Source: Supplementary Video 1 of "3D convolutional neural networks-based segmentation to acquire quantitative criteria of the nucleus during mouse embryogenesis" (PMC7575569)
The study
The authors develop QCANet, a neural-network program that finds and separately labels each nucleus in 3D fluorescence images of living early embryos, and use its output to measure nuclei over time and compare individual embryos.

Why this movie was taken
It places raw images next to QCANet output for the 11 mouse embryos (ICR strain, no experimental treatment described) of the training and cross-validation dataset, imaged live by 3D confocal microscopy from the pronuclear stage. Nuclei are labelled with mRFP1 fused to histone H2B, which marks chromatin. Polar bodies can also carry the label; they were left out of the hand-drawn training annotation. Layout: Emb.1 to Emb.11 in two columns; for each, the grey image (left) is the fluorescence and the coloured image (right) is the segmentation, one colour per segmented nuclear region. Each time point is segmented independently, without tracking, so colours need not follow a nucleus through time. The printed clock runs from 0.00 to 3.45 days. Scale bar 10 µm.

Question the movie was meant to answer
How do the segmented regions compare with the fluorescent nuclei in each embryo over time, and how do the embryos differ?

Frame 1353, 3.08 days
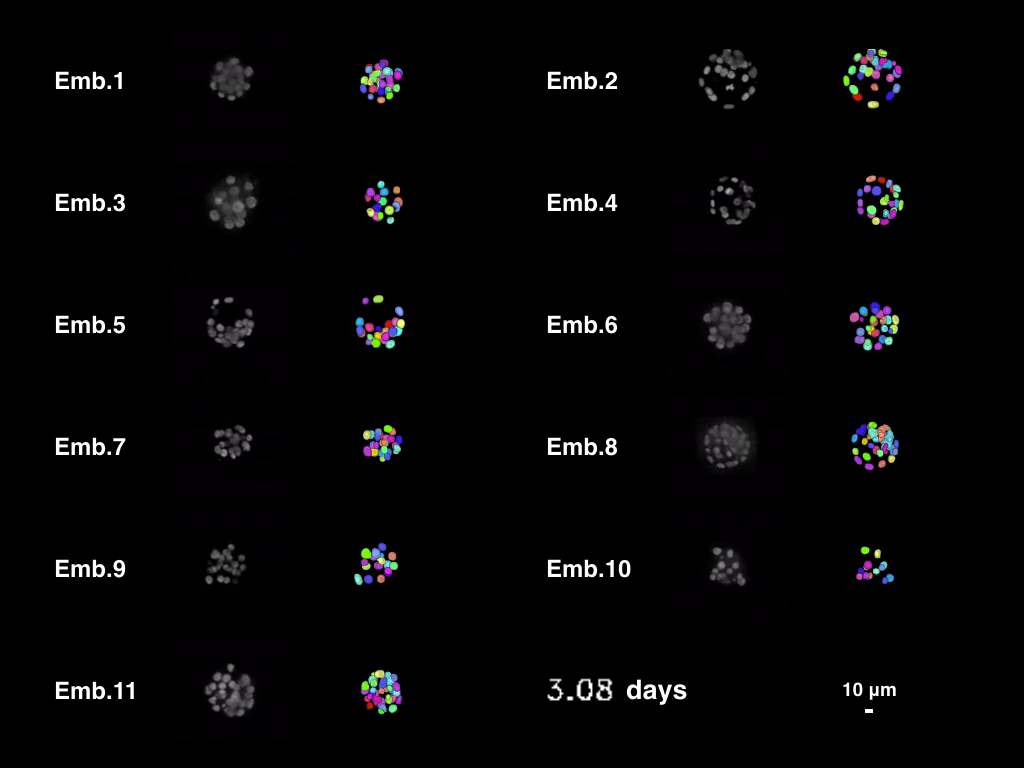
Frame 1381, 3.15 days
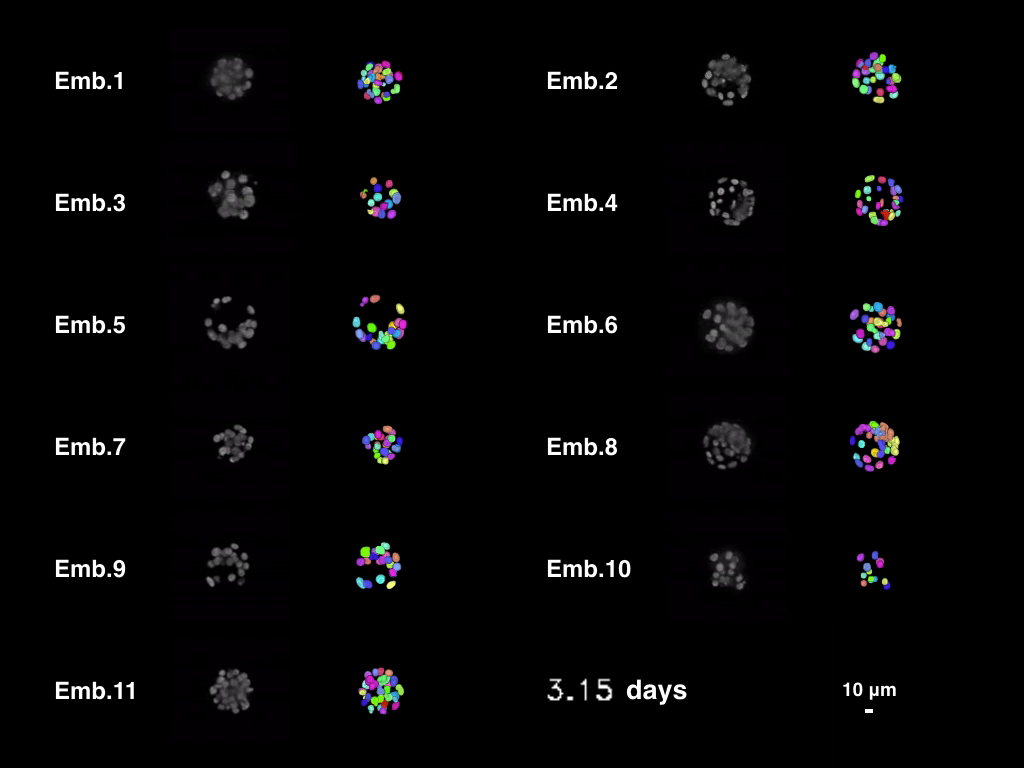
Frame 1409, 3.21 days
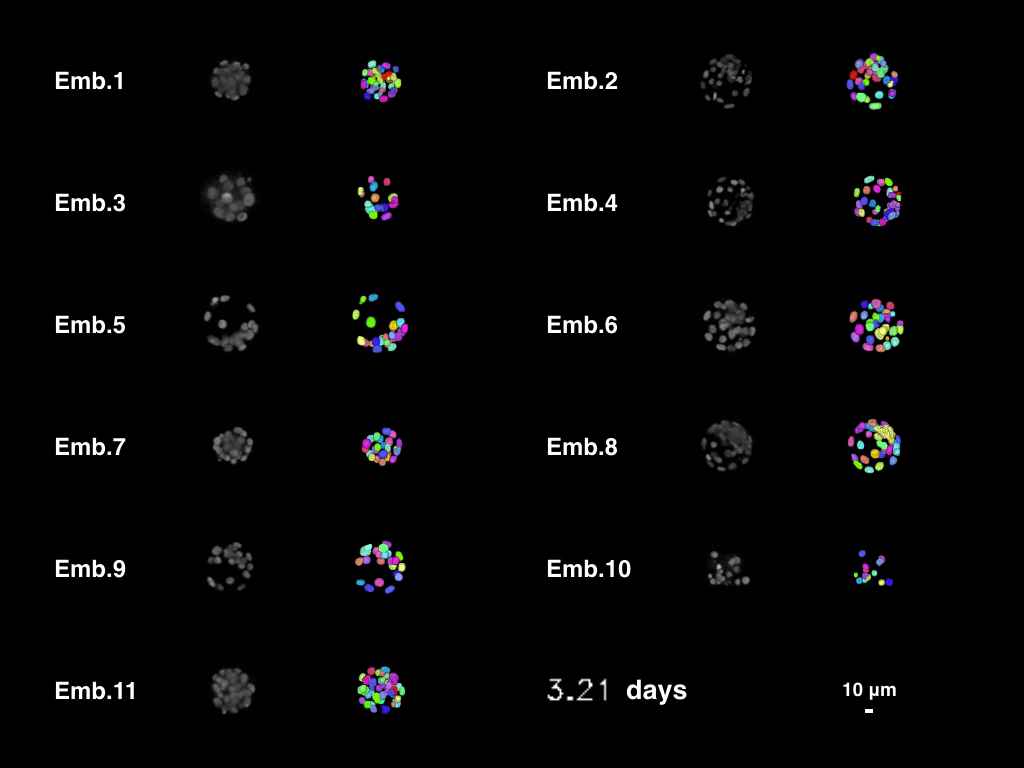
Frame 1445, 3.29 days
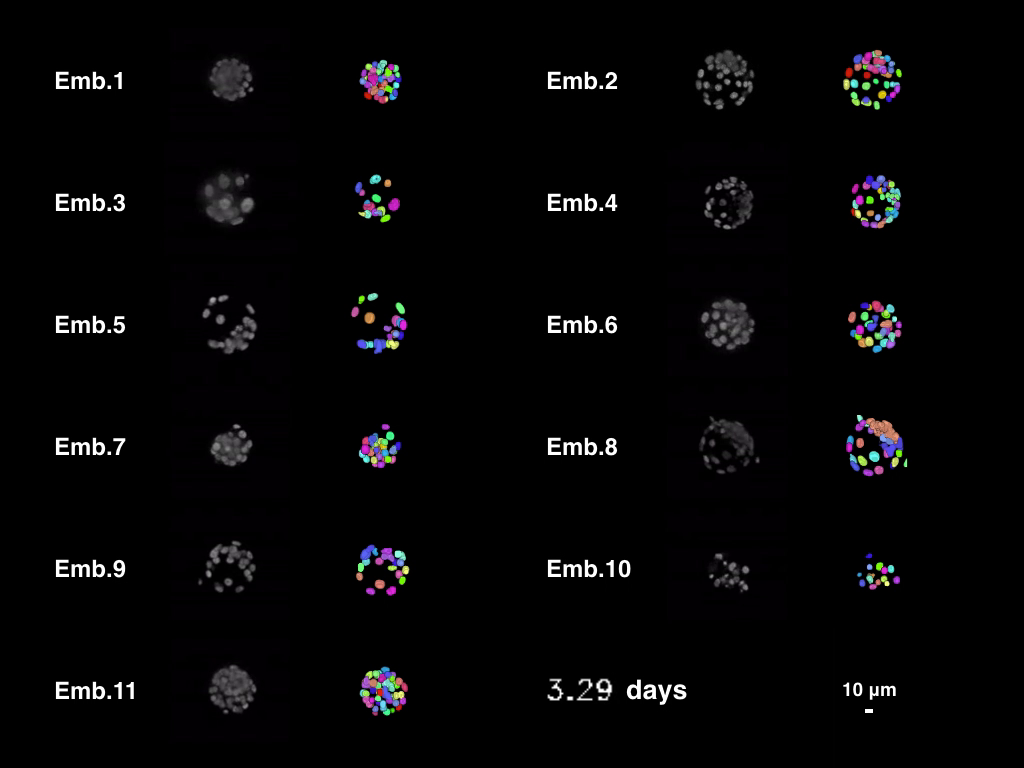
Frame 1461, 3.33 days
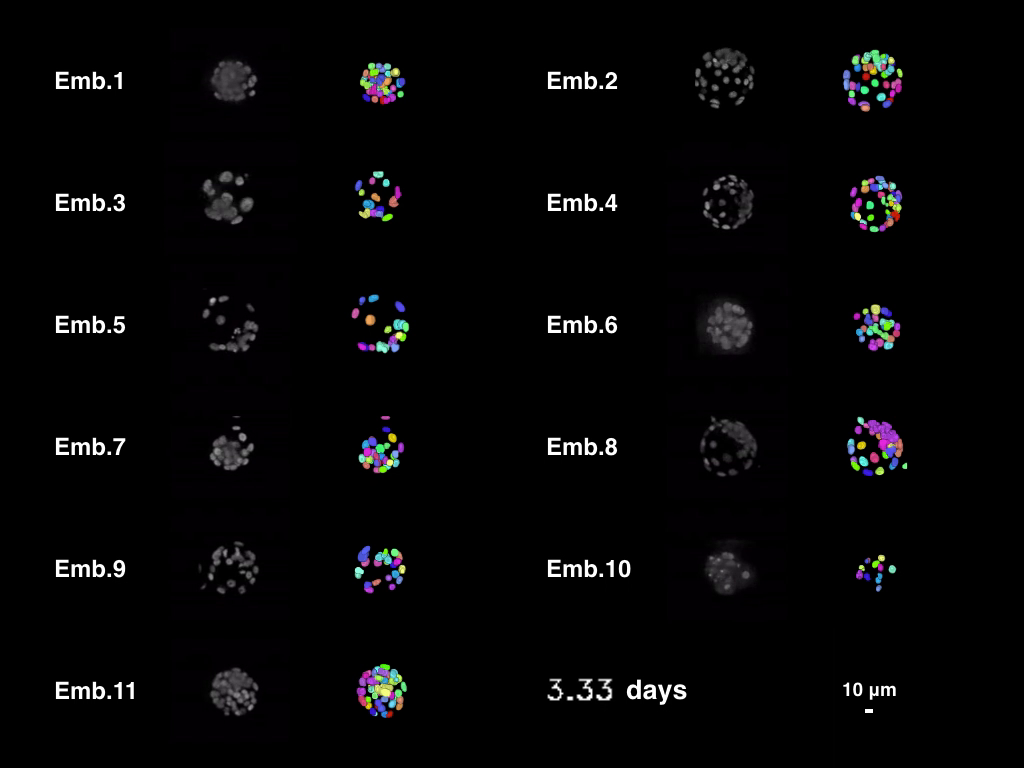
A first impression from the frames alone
Nuclear shells contract abruptly close to outer-cell mitoses. Emb.2 narrows by about a fifth within an hour just after a shell cell divides, and starts to reopen by about 3.17 days. Emb.11 and Emb.3 each narrow by about a seventh close to mitotic figures. Contraction of expanding blastocysts is well known; the possible novelty is the timing against individual outer-cell divisions. Fluid loss through a briefly open seal is inferred. Emb.4 and Emb.9 divide with cavities open, so any effect may depend on tension, cell position or cavity size.

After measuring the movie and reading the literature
Mouse blastocysts deflate while outer cells divide
In five of eleven mouse embryos the shell of nuclei shrank by about a tenth to a fifth, mostly within an hour, and each time an outer cell was visibly dividing, but most bouts of outer-cell division caused no such shrinkage, and this link has already been described for mouse blastocysts.

A mouse blastocyst inflates by pumping fluid into a cavity sealed by its outer cells, and it can deflate suddenly. The first reader proposed that deflations cluster around outer-cell divisions.

What the movie cannot show comes first: only chromatin is labelled, so fluid loss, open junctions and causation are untested.

The contractions are real in 5 of 11 embryos. By the hull of segmented nuclei, Emb.2 fell 20% in about 50 minutes and regrew, Emb.11 fell 17% in about 70 and regrew, and Emb.3 fell 18% in about 20 without recovering; Emb.6 (-13%) and Emb.8 (about -9%) join them. Grey images show nuclei crowding. Only three of the five contract at or after the paper's own blastocoel time.

The timing needed repair. Grey and coloured panels are out of step: grey trails by about 50 minutes in Emb.11 and 60 in Emb.3, and leads by 20-30 in Emb.2. Within the grey panel, an outer mitotic figure appears at or within about 30 minutes before 5 of 5 contractions; the clearest are Emb.11 and Emb.6, where the dividing cell lies in the wall that moves in.

Is this beyond chance? The tests disagree. Aligning lag-corrected diameter to hand-marked outer mitoses in eight embryos, growth over the next 40 minutes is 3.4 percentage points lower than otherwise, in 7 of 8 embryos, with p = 0.0002 against shifted times. But marking was not blind and some windows were set around contractions. Divisions are so frequent that five hits of five has about a 6% chance. A coarse automatic score found nothing (p = 0.34, 11 declines), and a second detector also found nothing but failed validation. Only 7 of 19 mitotic bouts go with a fall of 8% or more; Emb.2 grows through many later divisions and Emb.4 merely pauses. Division is not sufficient.

The source paper reports expansion but no contraction; its overlays and summary plots hide it. The mechanism is already published: from established knowledge, Chan et al. (Nature 2019) found that highly tense trophectoderm fails during mitotic entry, giving rupture and collapse. I could not open that paper; the nearest I opened is a review citing it for blastocyst oscillations and describing burst-and-heal cycles.

Verdict: observation confirmed in 5 of 11 embryos, interpretation partly supported, finding already known. The useful by-product is a warning that this movie's paired panels are offset in time.

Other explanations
1. Coincidence of frequent mitoses with spontaneous collapse: about 20%. For: high base rate, p = 0.34 automatic score, 12 of 19 bouts without a fall of 8%. Against: aligned shuffle test (not blind), 5 of 5, wall position in Emb.11 and Emb.6.
2. Phototoxic or culture damage causing leak and division trouble: about 10% overall, likeliest in Emb.3 (slow, asynchronous embryo in Fig. 7, no regrowth) and Emb.6 (no regrowth). Not excluded.
3. Rotation, flattening or focus altering the xy projection: about 5%. Against in Emb.2 and Emb.11: nuclei crowd, cavity closes, regrowth follows. For: no z, and grey images blur around several events.
4. Segmentation or hull error: rejected for Emb.2, 3, 6, 11, where the grey images show the shrinkage; accepted for Emb.5.
5. Panel time offset making a false order: real across panels (up to 60 min); removed by using grey alone, or by correcting the fitted lag.

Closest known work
Nearest opened: PMC13571819, a review that cites Chan 2019 and Niimura 2003 for lumen volume oscillations in blastocysts and describes the burst-heal model of junction rupture, fluid release and resealing. Same kind of cycle; the passages read do not tie it to mitosis.
Closest of all, NOT opened (not found in PMC): Chan et al. 2019, Nature 571:112, "Hydraulic control of mammalian embryo size and cell fate". From established knowledge of its abstract: at a critical trophectoderm tension, adhesion cannot be sustained during mitotic entry, giving rupture and blastocyst collapse. Same organism, event and cause, with mechanical data lacking here. What is left as new: only further examples in another data set.
PMC11906357 (opened): blastocyst cavities expand and collapse; no mitosis link in passages read. PMC8096435 (opened): cites Chan 2019 on tension and blastocoel size. PMC6912163 (opened): no match for collapse or mitosis. PMC7423972 (opened): mitotic rounding review; blastocyst collapse not found in passages read.

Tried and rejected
Condensed-chromatin score with circular shift: p = 0.34, n = 11 declines; coarse, but counts against. Paired-spot anaphase detector: p = 0.89, failed validation by missing clear anaphases in Emb.4 and Emb.7. Grey-threshold hull diameter: unstable when one nucleus is very bright, cross-check only. Emb.5 and Emb.10 automatic steps: hull error or noise. Reading timing across panels: rejected for the offset. Coincidence of 5 of 5 alone: 6%, not decisive.

